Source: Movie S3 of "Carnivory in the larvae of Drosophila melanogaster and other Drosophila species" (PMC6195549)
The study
The author keeps Drosophila melanogaster and other Drosophila species on different foods (cornmeal medium, yeast medium, fruits, and foods of animal origin such as beef, pork, chicken and clam) and examines feeding, egg laying, survival and development.

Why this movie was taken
It belongs to the part on how larvae behave around dead adults of their own species in laboratory cultures. It shows a D. melanogaster culture fed Manila clam, with larvae and adult carcasses. The flies are a wild-type laboratory strain collected in Beijing; no mutant or fluorescent marker is mentioned, and colours are natural. It was filmed with a compact camera on a stereo microscope eyepiece and edited afterwards, so cuts are possible. Single view, opening with a text title card. No clock or scale bar is visible in the two frames checked, and real timing and playback speed are not stated. Larval age, how the adults died and whether the clam lay on plain agar or on medium are not stated for this movie. The file was matched by caption and file order.

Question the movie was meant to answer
What do the larvae do, if anything, with the dead adults in the culture, and where on the bodies?

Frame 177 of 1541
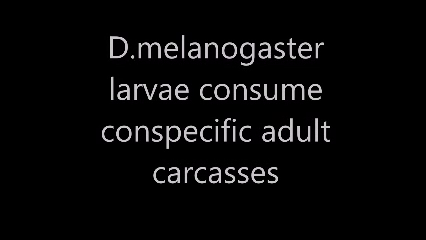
The system is a Drosophila melanogaster culture in which larvae share their food, Manila clam, with the bodies of dead adults. A larva feeds by rhythmically extending and retracting its head skeleton, so that the paired mouth hooks rake soft material toward the pharynx, whose muscles pump it into the gut. In other work, larvae live mainly on yeasts and bacteria in fermenting fruit, release digestive enzymes onto their food, and attack or scavenge conspecifics when poorly fed. Larvae reared only on intact adult carcasses even gained red eye pigment in their guts [PMC4585850], so the sclerotized cuticle does not keep them out. An adult carcass offers protein, lipid and sterols, and larvae would probably enter at soft places: intersegmental membranes of the abdomen, the neck, the mouthparts, the genital or anal opening, or wounds and decayed patches. Microbes growing on the body could be the food as much as the fly tissue.

The movie asks whether larvae use the carcasses, and where. No animal is visible yet: the frame is a title card stating that larvae consume adult carcasses, which is the author's conclusion rather than evidence. Sustained mouth-hook strokes at one site, larvae lodged inside a body, or loss of carcass tissue would support it; mere crawling over bodies would not.

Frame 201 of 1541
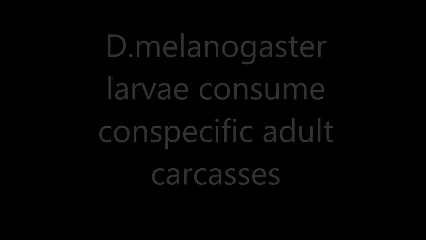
The larvae and carcasses have still not come into view: only the title card is fading out, so this interval says nothing about whether, or where, larvae feed on dead adults. The stated conclusion remains untested, and no earlier point is strengthened or weakened.

When the culture appears, the first thing to settle is whether larvae gather on the bodies more than on the clam around them, because larvae crowd any moist, microbe-rich surface and are drawn to one another's feeding sites. The more telling sign would be posture. A feeding larva typically anchors its body and works its head into one spot, leaving its posterior spiracles exposed to air, whereas a crawling larva sends peristaltic waves from tail to head and moves on.

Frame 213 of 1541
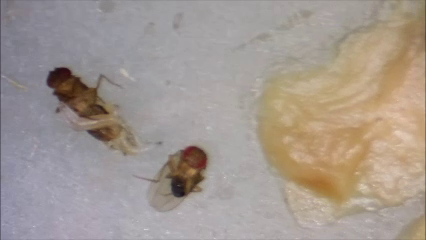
The culture is now visible: two adult flies lie on their food surface beside a piece of clam, and they offer larvae two contrasting bodies. On the longer fly, pale, soft-looking strands cross the abdomen and cluster at its rear end. They are probably larvae, whose thin, unpigmented cuticle contrasts with the adult's tanned sclerites, but crumpled wings could look similar, and a single still view shows neither peristalsis nor mouth-hook strokes. If they are larvae, they sit at the abdomen, where flexible membranes and the genital and anal openings offer easier entry than the rigid thorax, and where fat body, gut and any eggs would be richest.

The shorter fly, with its small dark abdomen and intact spread wing, carries no obvious larvae, nor does the exposed clam. That hints at a preference for one body, but larvae hidden inside tissue would be missed. Feeding is not yet demonstrated; independent movement of the pale bodies would settle their identity.

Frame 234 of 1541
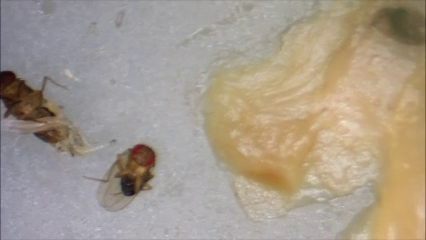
At least one larva is alive on the longer carcass: a pale, soft body lying across its abdomen swings its free end away from the thorax and straightens, while the dead fly's head and raised leg keep their positions relative to each other. Both flies and the clam shift together because the view moves, but this bending is independent of that shift, so it makes crumpled wings an unlikely explanation for this strand. A second dark-tipped body projects from the abdomen's rear and seems to extend slightly.

Both free ends taper to a clear tip with a dark mark showing through, as a larva's narrow front end does over its dark head skeleton. The heads are therefore probably outside, and muscles shortening along one side of the fluid-filled body would swing them like this. Hind parts resting on the abdomen while heads move free fits searching better than feeding, and no mouth-hook strokes are resolved. The shorter fly and the exposed clam still show no obvious larvae.

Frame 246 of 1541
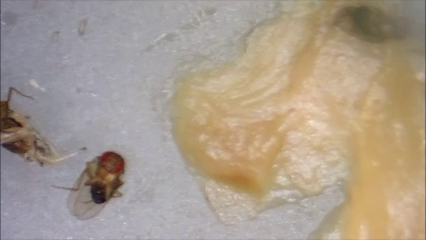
The larva at the rear of the longer carcass holds its head out in the open while its hind part rests at the abdomen. Its slender free end stays extended and its dark mark, the head skeleton, hardly moves relative to the fly as the view slides toward the clam. A bright line runs along this end toward the tip; it is probably one of the air-filled tracheal trunks, which run the length of a larva and so do not tell head from tail. The narrowing, clear tip does, and it marks the head. A head held still in the open is not feeding on the carcass, though the hidden hind part shows that the abdomen gives it shelter or a foothold.

Inside the pale rear of the abdomen, dark marks seem to deepen. Sharper focus is the likeliest reason, since no regular feeding stroke accompanies it; they could be remains of the fly or larval gut contents.

The crosswise larva shows no clear movement of its own while the edge of the view hides its head. The shorter fly still carries no obvious larvae.

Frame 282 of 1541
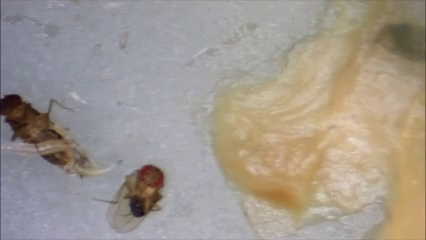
The rear larva stays with the longer carcass throughout this interval. Its hind part remains at the end of the abdomen while its slender, dark-marked head is held outside. Apart from the sliding view, the head end's exposed length varies only slightly, without a clear trend. That could reflect body-wall contractions, but blur around the tip prevents a firm reading. A larva that pauses with its head raised off the food is probably resting or sampling the air rather than eating.

The crosswise larva is visible again, reaching well beyond the fly's side with bright lengthwise streaks. These are probably its paired tracheal trunks, filled with air and seen through thin, unpigmented cuticle; its outer end is out of view.

The speckling in the rear abdomen persists without a sustained change. The shorter fly and exposed clam still show no obvious larvae; no feeding strokes or tissue loss can be seen.

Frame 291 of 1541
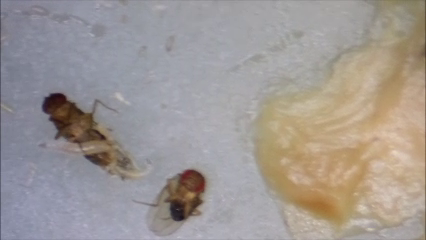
The rear larva draws its head back toward the dead fly while its hind part stays at the abdomen's end. Its dark-marked tip comes steadily closer to the body and curls upward, although the fly's head and raised leg hold their arrangement, so the sliding view cannot explain it. Muscles along one side of the body wall probably shorten and swing the front, which is how a larva casts its head to sample a new direction. The turn brings the mouthparts toward the carcass, but they do not touch it, so it is a change of heading rather than feeding.

The crosswise larva now shows its tapered, dark-marked outer end as well as its lengthwise streaks, so its head too is in the open, well clear of the fly's side. Its other end remains at the abdomen. Both animals appear to use this region as an anchor, but mouth-hook strokes and tissue loss are still not visible. The shorter fly still has no obvious larvae.

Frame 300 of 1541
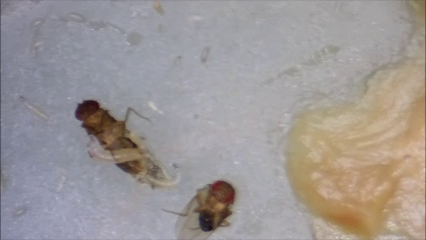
The crosswise larva folds its head end sharply toward the dead fly's thorax while the rest of its body stays across the abdomen. The dark-marked end first points away from the fly, quickly swings inward and then tightens into a hook beside the thorax; the fly's own head and raised leg keep their arrangement. Contraction of body-wall muscles along one side would produce such a bend. With the earlier outward swing, this is a larva casting its head from side to side over a fixed hind part.

The turn places the mouthparts against the carcass for the first time in view. Whether they scrape there cannot be told, because the tip blurs as it folds. No travelling peristaltic wave is evident, and the animal stays put.

The rear larva continues to curl its dark-marked head up and toward the carcass, more slowly. Both remain anchored at the abdomen, but feeding strokes and tissue loss are still not visible.

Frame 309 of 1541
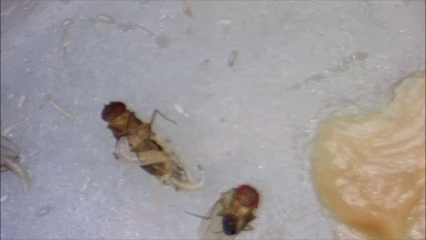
The crosswise larva holds its hooked posture and presses its folded head end more fully against the side of the dead fly's thorax, while its middle stays across the abdomen. The folded part looks shorter and thicker than before, as expected if body-wall muscles contract around a fixed volume of body fluid. The quick swing has therefore given way to a held bend. The larva may be probing the soft membranes around the leg bases or the thorax-abdomen junction, but no repeated mouth-hook stroke is visible.

The rear larva barely changes, keeping its hind part at the abdomen's end and its head curled upward.

The sliding view also brings in what is probably another winged carcass, with a pale, curved, larva-like body beside it. If so, contact with dead adults is not limited to the longer fly, though the shorter one still has no obvious larvae.

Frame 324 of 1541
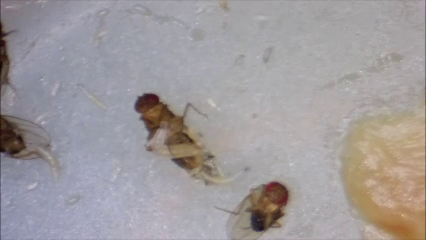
The crosswise larva now stretches its head end from the thorax's side onto the dead fly's underside, reaching toward the leg bases while its middle stays across the abdomen. The folded part grows longer and narrower, mostly late in the interval, as expected if circumferential squeezing of the fluid-filled body drives one end forward. The larva may be probing flexible membranes between the leg bases, but no repeated mouth-hook stroke is visible.

The rear larva reverses its earlier curl: its head uncurls and the dark mark moves away from the carcass, while its hind part stays at the abdomen. It has thus swung toward the body and away again without touching it, which fits a head cast rather than a bite.

The neighbouring winged body is now clearly another fly, and the pale, larva-like form lies behind it with one end under the wing tips. That form shows no clear movement of its own.

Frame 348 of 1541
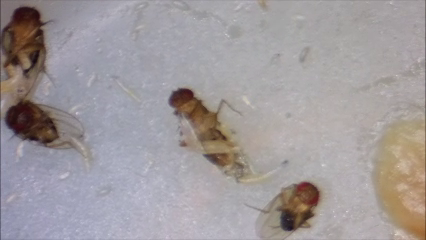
The crosswise larva shifts its reach from the dead fly's underside to the side of the thorax. Late in the interval, its head end stretches forward to the neck as a thin pale strand, while its middle stays across the abdomen. Sweeping the head over new places while the body stays anchored fits searching better than a sustained bite. The rear larva keeps its hind part at the abdomen and extends its dark-marked head slightly further into the open.

The view now takes in more of two neighbouring flies. The lower one still has the pale form at its wing tips, without movement of its own. The upper one has a pale, translucent hind region that could be a wing lying over hidden larvae or emptied tissue; with no earlier view, tissue loss cannot be inferred.

A slender, dark-tipped form lying in the open, probably a small larva, stays put, so apparently not every larva is on a carcass.

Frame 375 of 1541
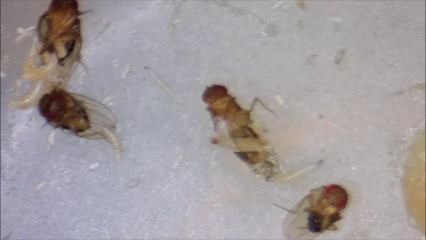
The upper neighbouring fly carries what are probably one or more larvae at its hind end, so the abdomen is again where larvae and dead adult meet. As the view slides, a thick, pale, curved body comes fully into sight with one end against that hind region and the other in the open, beside soft material that could be more larvae or spilled fly tissue. The fly's rear looks open, with dark cuticle around a pale core, as might be left if larvae or decay had removed its contents. None of these forms clearly moves on its own.

The crosswise larva first keeps its head beside the longer fly's neck, then draws it back along the side of the thorax, so its visit to the neck was brief. The rear larva, the lower fly's pale form and the small larva in the open stay essentially put. Prolonged attachment at abdomens suits use of the bodies, but neither mouth-hook strokes nor ongoing tissue loss is visible.

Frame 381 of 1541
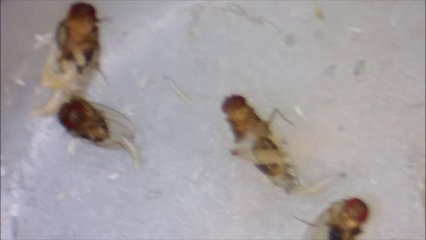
The crosswise larva keeps pulling its head back during this short interval: the free end folds away from the front of the thorax and shortens toward the dead fly's waist, while its middle stays across the abdomen. Shortening a fluid-filled body by its lengthwise muscles would withdraw the head in this way. The rear larva keeps its hind part at the longer fly's abdomen and its dark-marked head extended, so its slow outward stretch has paused or is too slow to register here. The lower neighbour's pale form and the small larva in the open also hold their positions. The view slides and blurs late on, so fine mouth-hook work would be missed.

The upper neighbour's head has come into view, which helps orient its body. Behind a largely intact head and thorax, pale larva-like forms and soft material occupy the place where a rounded abdomen should be. The hard thoracic cuticle has apparently lasted while the softer abdomen opened or collapsed. Larval feeding would produce that pattern, but so would microbial decay or earlier injury, and no tissue is seen being removed.

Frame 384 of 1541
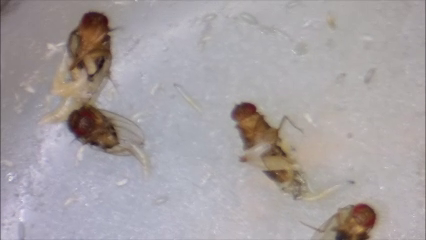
The crosswise larva turns its withdrawn head to a new place: as the view sharpens, the free end lies across the dead fly's underside at the waist, pointing toward the raised leg rather than the neck. The change takes only a few frames, so the larva pulls back from one side and reaches to the other without settling. The rear larva's hind part stays at the longer fly's abdomen and its exposed head keeps the same length and angle.

The sharper focus also clarifies the anatomy of the neighbours. In the upper fly, legs cross an intact thorax, and behind dark cuticle fragments lie pale, soft forms where the abdomen should be. At least one is tapered and probably a larva; the others could be larvae or spilled tissue. The lower fly's pale form meets the wings beyond the visible end of the body.

Small pale grains and clear oval outlines on the surface may be eggs or empty eggshells. Feeding is still neither shown nor excluded.

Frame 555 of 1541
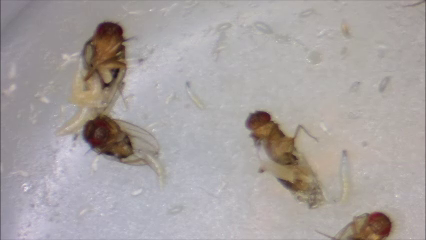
The rear larva leaves the longer fly. It stays extended at first, then its dark-marked head swings forward alongside the body and the hind end that had rested against the abdomen pulls away, so the larva finally lies just clear of it. The head leads and the rear follows, as in a turn into a crawl. The small larva in the open has also crept a little way, dark tip first.

The crosswise larva keeps its middle at the abdomen while its free end arches over the thorax and stretches toward the fly's head, then slips down to the thorax's side. This wide search without settling suggests probing rather than feeding at one spot.

A larva is lodged under the upper neighbour too: in the second half of the interval a clear front end with a dark tip pokes out beside its thorax, near the leg bases, and swings there. The legs shift slightly against the thorax, probably pushed by this larva. The thorax's underside can thus shelter larvae as well as the abdomen. No tissue loss is evident.

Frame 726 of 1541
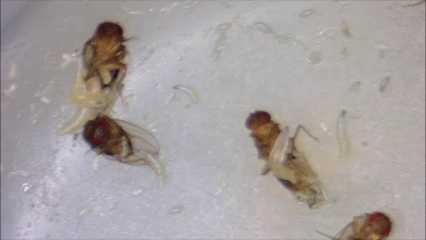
The larva that left the longer fly now crawls away with its dark tip leading and its whole body following, covering nearly its own length. It swings that end aside before straightening again, like a larva sampling with its head. The small larva in the open bends its dark-tipped head sideways in the same way.

The crosswise larva, its middle still at the abdomen, repeatedly arches its free end over the thorax toward the leg base, then stretches and shortens there. It is probably probing, since it never settles on one point.

A dark tip pokes from the longer fly's rear flank and withdraws again, suggesting another larva inside or beneath the abdomen. Under the upper neighbour's thorax, the lodged larva pushes its clear, dark-tipped head out, casts it and pulls it in several times, and a dark mark, probably another head skeleton, appears in the soft mass where the abdomen should be. A pale strip widens between the lower fly's abdominal plates, probably one more larva. Live larvae thus occupy several carcasses, but tissue removal is still not visible.

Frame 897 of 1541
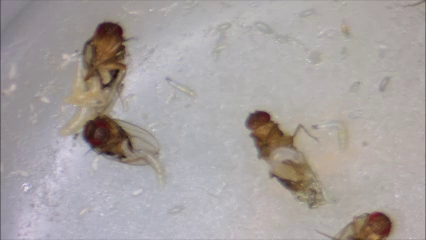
The larva that left the longer fly is now turning back toward it. It first stretches ahead, then swings its dark-tipped head away from the carcass, stops, and sweeps to the other side, ending bent at a right angle with the head reaching toward the fly's leg. In other work, larvae sample odour with such head casts and tend to stop casting when the scent rises [PMC4657977], so it is probably steering by cues from the carcass, though one turn could be chance.

The crosswise larva alternates long reaches with tight folds. Its free end passes over the thorax, stretches up beside the neck, curls back to the waist, reaches the neck again, and finally doubles over onto the abdomen. Its other end stays fixed there, perhaps beneath the abdominal wall, giving it purchase. Searching for an entry would look like this, but so would failed attempts to pull free.

The small larva in the open straightens. Under the upper neighbour's thorax the lodged larva keeps poking out its dark-tipped head and withdrawing it. On the lower fly the pale strip slides from the abdomen toward the wings, the wing fold shifting with it. No carcass tissue is visibly removed.

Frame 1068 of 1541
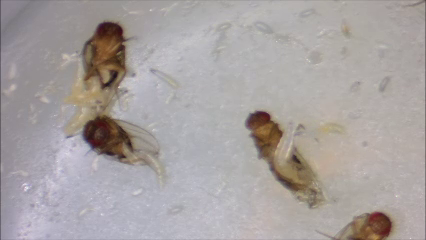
The larva that had turned back now completes its return, crawling head first to the longer fly's raised leg. It stretches until its dark-tipped head meets the leg's bend, then moves its mouthparts down the outer segment and in toward the leg base, straightening and drawing its rear up behind. The leg itself keeps its place; its outer part only seems broken where the larva's clear front lies over it. The return makes steering by carcass cues more likely than chance, but contact with a hard leg does not show feeding.

The crosswise larva repeats its cycle of reaching to the leg, folding back onto the abdomen, stretching toward the neck, folding and reaching again. Its paired tracheal trunks show along the free part, and its thick base merges with the pale abdominal contents, so much of its body probably lies inside the opened abdomen. It may be probing from inside or struggling to leave.

The small larva in the open creeps head first toward the upper neighbour. There a dark-tipped head again pokes out beside the thorax, and another emerges at the far end of the soft mass. Tissue loss is still not evident.

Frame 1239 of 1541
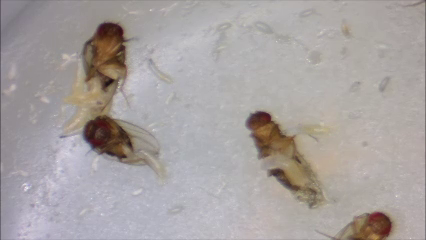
The crosswise larva switches sides, now working across the longer fly's opened abdomen instead of reaching for its leg. It first folds back and holds a tight hook beside the waist, then straightens along the abdomen, and finally arches its head over the opposite flank and holds it against the edge of the abdominal wall. As the head draws back, a dark corner of that wall springs out and stays out, probably pried loose by the mouth hooks or by the bending body. The larva's thick, blunt rear fills the trough between these walls, so the abdomen is open and gives it purchase. Loosening cuticle could expose tissue, but would also follow from struggling to get out.

The returning larva stretches past the outer leg until its slender head lies against the thorax near the leg base, and it largely stays there. Feeding at the soft joint membrane or resting would look alike, as mouth-hook strokes are unresolved.

At the upper neighbour a larva pushes its front out beside the thorax; a leg swings out with it and falls back as it withdraws. The small larva, close by, turns its head aside, and a dark-tipped larva stretches from the soft mass. Tissue being swallowed is still not visible.

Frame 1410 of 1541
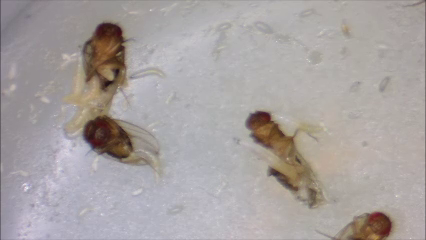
The crosswise larva uses its hind part as an anchor in the longer fly's opened abdomen while its head searches outside. It leaves the flank, reaches along the thorax into the open, draws back, hooks against the thorax, then reaches out again. Its free end clearly carries dark mouthparts, so its head is not feeding inside the abdomen. As it stretches, the pale filling of the trough shifts with it, so much of that filling is the larva itself.

A second larva works behind it, inside the abdomen: its clear, dark-tipped front curls along the trough, passes over the torn rim and sweeps back several times. This is the nearest thing yet to feeding within a carcass, although separate mouth-hook strokes cannot be made out.

The returning larva leaves the leg base. Its head swings beyond the fly's head, touches near the neck, and ends against the back of the head. The neck membrane is a plausible soft entry, but no bite is resolved.

The small larva in the open turns and stretches to the upper neighbour's flank behind the thorax, a second approach suggesting attraction to carcasses. There, another larva's dark-tipped end withdraws. Tissue removal remains unseen.

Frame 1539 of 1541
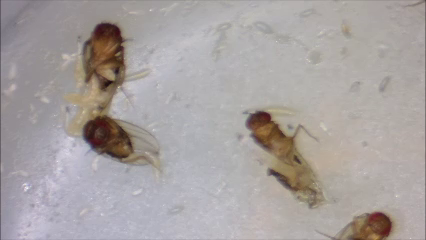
The larvae keep searching in and over the carcasses rather than settling at one visible feeding site. The returning larva passes the neck, slides along the fly's head and emerges beyond it with dark mouthparts leading and its rear drawn away from the leg, so the neck was a stop on its path, not an entry.

The crosswise larva hooks its head back against the thorax and stretches into the open by turns, still anchored in the abdomen. Behind it, the second larva's clear front sweeps across the open trough, pokes its dark tip past the far flank, returns to the torn rim and then turns forward beside its neighbour. A further dark tip shows beside the crosswise larva and another near the raised leg, so several larvae probably share this carcass.

At the upper neighbour, the small larva's exposed part shortens as it probably pushes under the flank behind the thorax, and dark tips emerge around the soft mass. The movie thus shows larvae returning to carcasses and working inside opened abdomens; feeding is the likely reason, but swallowing and tissue loss were never seen, and decay or injury could have opened them first.

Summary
Larvae in this culture search with a mobile, dark-tipped head while body-wall muscles work against body fluid, and they use dead adults as sites to enter, anchor in and return to. Real time is unknown, so I give frames. After the title card (to about 211), larvae were already at the abdomen of the longer carcass, hind parts against it and heads outside. Between 213 and 385, the crosswise larva swung, folded and stretched its head over the thorax, to the neck and back to the waist. By 555 a second larva had left the rear; it crawled away by 726, turned back by 897, met the raised leg by about 960, lay against the leg base until about 1240, and passed the neck to emerge beyond the head by 1539. The crosswise larva stayed anchored in the opened abdomen; at about 1230 a corner of abdominal wall sprang out as its head drew back from that edge. From about 1285 another larva's head swept repeatedly inside the same abdomen. At the upper neighbour, a head poked out beside the thorax many times (about 480–1160), once with a leg swinging out, and a small larva from the open reached the body by about 1430.

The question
The movie answers this partly. Larvae occupy, probe and return to dead adults, mainly at the abdomen: the longer fly's is open with at least two larvae in it, and larvae and soft material replace the upper neighbour's (375–1539). A larva also lodges beside or under the upper fly's thorax, and one moves through the lower fly's abdomen and wings. Heads touch leg bases, neck and head, but move on. Hard heads and thoraces remain recognisable, while the shorter fly shows no obvious larvae and later lies partly out of view. Feeding is the likely reason: in other work larvae reared on intact adult carcasses took eye pigment into their guts [PMC4585850], and the paper's cornmeal movie likewise shows a carcass with head and thorax kept and larval heads working where the abdomen should be. Here, no mouth-hook strokes, swallowing or tissue loss are resolved. The abdomens were open or damaged when clearly seen, so decay or injury could have come first. The title's "consume" goes beyond these frames.

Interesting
First, a larva left a carcass, cast its head and returned (about 550–960), and the small larva also reached a carcass. Carcass odour or other larvae may attract them. Confidence is moderate to low, with only two animals. Offer carcasses, clam and larva-conditioned agar, with wild-type and anosmic (Orco mutant) larvae.

Second, larvae share opened carcasses while the shorter fly seems unused. An opening, once made, may admit many larvae, or bodies may differ in age or decay. Sharing is fairly certain; the cause is not. Offer matched intact and punctured, sterile and microbe-bearing carcasses, and count entries; dyed carcass tissue would show ingestion.

Third, the crosswise larva's head lay at the edge of the abdominal wall just before a corner of it stood out (about 1204–1231). Larvae may widen openings mechanically, helping later feeders, though this one may have been struggling free. Confidence is moderate for the link and low for the purpose. Film fresh carcasses with and without larvae at higher magnification, tracking cuticle tears and mouth hooks.

